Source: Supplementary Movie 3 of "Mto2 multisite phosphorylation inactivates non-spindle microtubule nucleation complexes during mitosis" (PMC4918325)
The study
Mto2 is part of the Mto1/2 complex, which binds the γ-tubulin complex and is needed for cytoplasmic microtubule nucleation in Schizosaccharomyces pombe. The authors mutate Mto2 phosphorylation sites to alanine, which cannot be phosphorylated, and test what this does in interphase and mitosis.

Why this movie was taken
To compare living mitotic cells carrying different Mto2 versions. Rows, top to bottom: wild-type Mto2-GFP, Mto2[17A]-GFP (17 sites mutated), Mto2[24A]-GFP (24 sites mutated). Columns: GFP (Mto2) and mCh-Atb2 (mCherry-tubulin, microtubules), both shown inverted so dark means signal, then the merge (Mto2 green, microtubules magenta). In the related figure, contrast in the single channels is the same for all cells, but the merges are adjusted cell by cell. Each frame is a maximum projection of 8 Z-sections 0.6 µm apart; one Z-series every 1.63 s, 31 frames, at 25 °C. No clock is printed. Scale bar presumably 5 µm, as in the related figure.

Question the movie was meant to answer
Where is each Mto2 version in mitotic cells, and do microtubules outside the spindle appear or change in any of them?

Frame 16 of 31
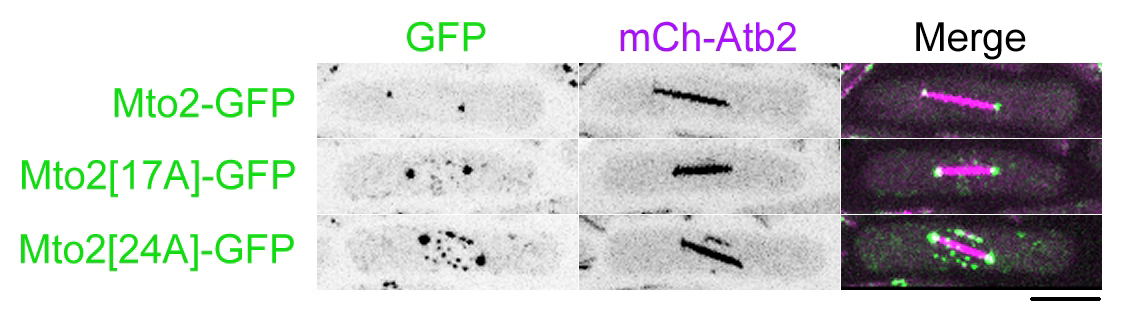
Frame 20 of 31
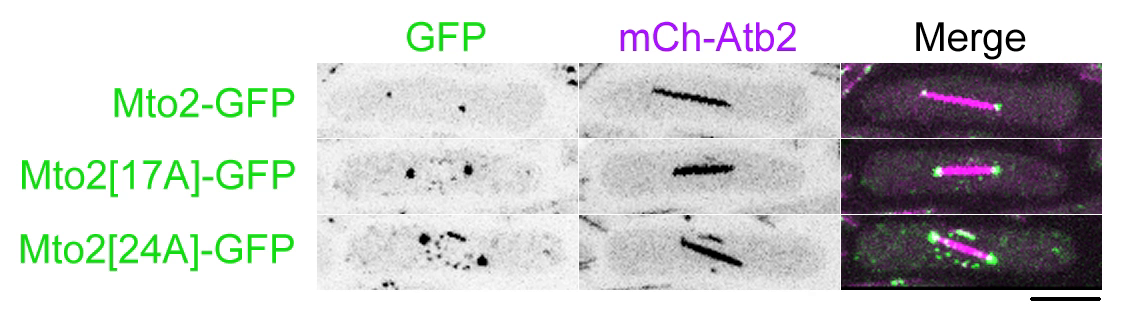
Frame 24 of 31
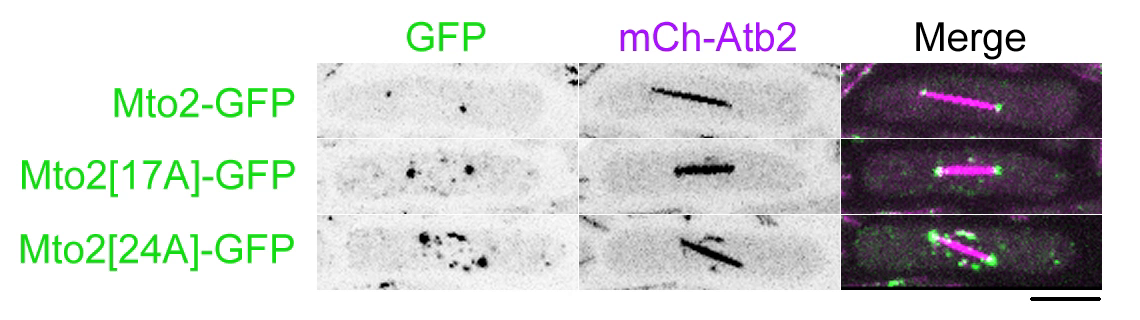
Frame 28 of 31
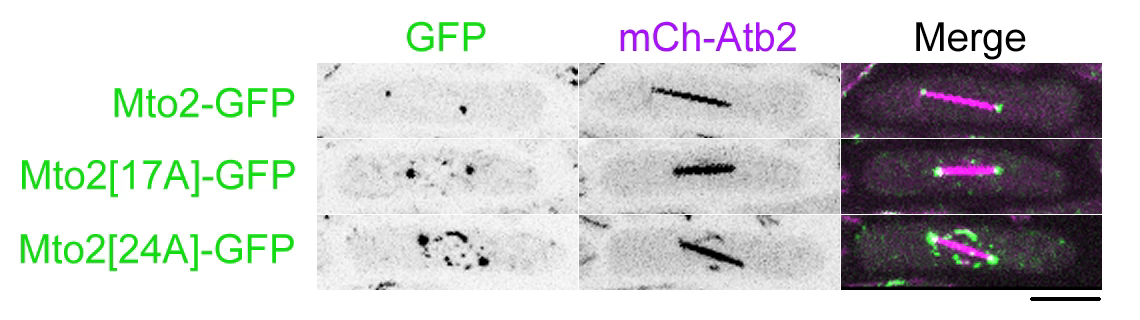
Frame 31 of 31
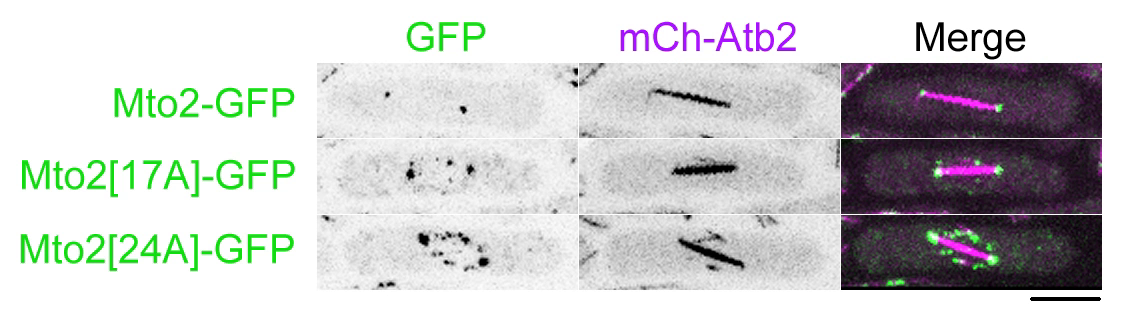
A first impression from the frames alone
Mto2[24A] puncta merge into one continuous coat as a microtubule tip retracts, then separate again. Seen: three spaced puncta close up, with the outermost moving in alongside the retracting tip. They form a continuous stretch about 1.3-1.5 µm long by frame 20, which stays compact to about frame 27 and breaks into four or five puncta by frame 31. Inference: Mto2 complexes may be swept by a depolymerising end, slid by a motor, or clustered reversibly. Retraction at the same time as the merger favours sweeping but does not explain the later separation. The background describes Mto2 as a nucleation factor and gives no reason for it to behave as a mobile coat.

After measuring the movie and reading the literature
Nucleation spot follows a microtubule end and bunches
In one event in one mitotic yeast cell carrying unphosphorylatable Mto2, a spot of this microtubule-starting protein moved inward with the end of a short extra microtubule and joined other spots in one unresolved streak; ordinary sliding of microtubules past each other is a likely but untested cause.

The tests that would settle the cause could not be run: there is no end marker, no motor mutant, no single Z-section and no second cell. What follows is one event in one mitotic Mto2[24A] cell.

The closing-up of the spots is seen. From frame 14 to 19 the outer Mto2 spot and the right tip of the short microtubule beside the spindle move inward about 1 µm in 8 s, staying within 0.14 µm of each other, while the middle spot hardly moves. From frame 19 to 30 the longest connected GFP stretch is 1.34-1.55 µm in 12 of 12 frames, against 0.56-0.99 µm in the 18 frames before. 'Coat' is too strong: peaks are 0.35-0.5 µm apart, the display is clipped, and by another measure the spots had nearly bridged at frames 8-9.

The separation rests on one frame, the last. GFP in the region is then about 16% higher, so arriving material explains it as well as dispersal.

The mechanism is untested. About two thirds of the tubulin lost on the right reappears elsewhere (0.56-0.78 across measurement choices), which leans towards a short microtubule sliding left with the Mto2 spot on its end. Against this, only about 0.3 reappears in the middle; the rest is at the left, where new growth would look identical. Total tubulin also drifts by 6-13% without such a retraction, as much as the 12% change I relied on, and my left-end comparison is too imprecise to calibrate the test. In that left-end retraction a nearby spot was left behind, which speaks weakly against general sweeping, as that spot may have been on the nuclear envelope. Chance movement is also possible: 3 of 30 other spots move nearly as far, and the step correlation is only 0.62. I put sliding at 45% and carriage by a shrinking end at 35%.

Nothing here requires a new property of Mto2. Mto1[bonsai] puncta are known to stay on minus ends through bundling (PMC3989768), and the source Methods describe rapid interphase sliding. Fig. 7a marks this stretch with a green arrow as Mto2[24A] on a microtubule. Fig. 6 and Supplementary Fig. 6 show only static cells. The movement and merger are not described in what I read. The other two movies cannot test it. What remains new is a single mitotic example of a familiar kind of behaviour.

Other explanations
1) A depolymerising end carries or sweeps the punctum while the left end grows (about 35%). For: tip and punctum stay within 2 px; total tubulin falls; left growth can supply the recovered tubulin. Against: in the 1 other retraction (left end, x 116 to 126, f2-4) a nearby punctum was passed and left at x about 122-124; but whether that punctum was on the microtubule or on the envelope is unknown, so this is weak.
2) A punctum moving on the nuclear envelope, coincident with the retraction (about 12%). For: 3 of the other 30 tracks move nearly as far; step correlation only 0.62. Against: position follows the tip frame by frame.
3) Projection overlap or rotation (about 5%). For: maximum projection; spindle slope changes early (0.25 to 0.37 by f16). Against: slope stays 0.37-0.38 in f16-31, and spot spacings change unequally.
4) A true continuous, reversible coat (about 3%). Against: unresolved peaks, clipped display, separation in only 1 frame, GFP sum rising at that time.

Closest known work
PMC3989768 (opened, part), nearest: Mto1[bonsai]-GFP puncta nucleate single microtubules and remain on their minus ends during and after bundling; several puncta align along bundles; full-length Mto1-GFP binds the lattice. Differs: Mto1[bonsai] cells, free cytoplasmic puncta, no merging beside a mitotic spindle in the part read. What is left as new: one Mto2[24A] example beside a spindle in mitosis.
PMC4918325 (source, opened): same stretch labelled as Mto2[24A] on a microtubule; no dynamics described.
PMC6008054 (opened, passages): Mto1 at nuclear pores and at minus ends within bundles; no such movement in those passages.
PMC10914512 (opened, passages): less Mto2 phosphorylation, more puncta and mitotic cells with cytoplasmic microtubules; no such movement in those passages.
PMC2989437 (opened, part): Mto1 targeting; no such movement in the part read.
Remembered, not opened, leads only: Janson and colleagues on microtubule-bound γ-tubulin complexes and Klp2 sliding.

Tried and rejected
True continuous coat: peaks 0.35-0.5 µm apart, clipped display. Rigid tilt: unequal spacing changes. Channel lag: both channels taken simultaneously with an image splitter (Methods). Repeated or spliced frames: all frame-to-frame differences similar. First kymograph too saturated; path-following version misses the structure at f15, so a path-free zone measure was used. Using the left-end retraction to calibrate the tubulin balance: tried in a check, too imprecise (medians -0.11 to 0.40, wide ranges). Tubulin sum as proof of sliding: rejected, since drift without retraction is of similar size. Reversible dispersal: only f31 is clearly broken.

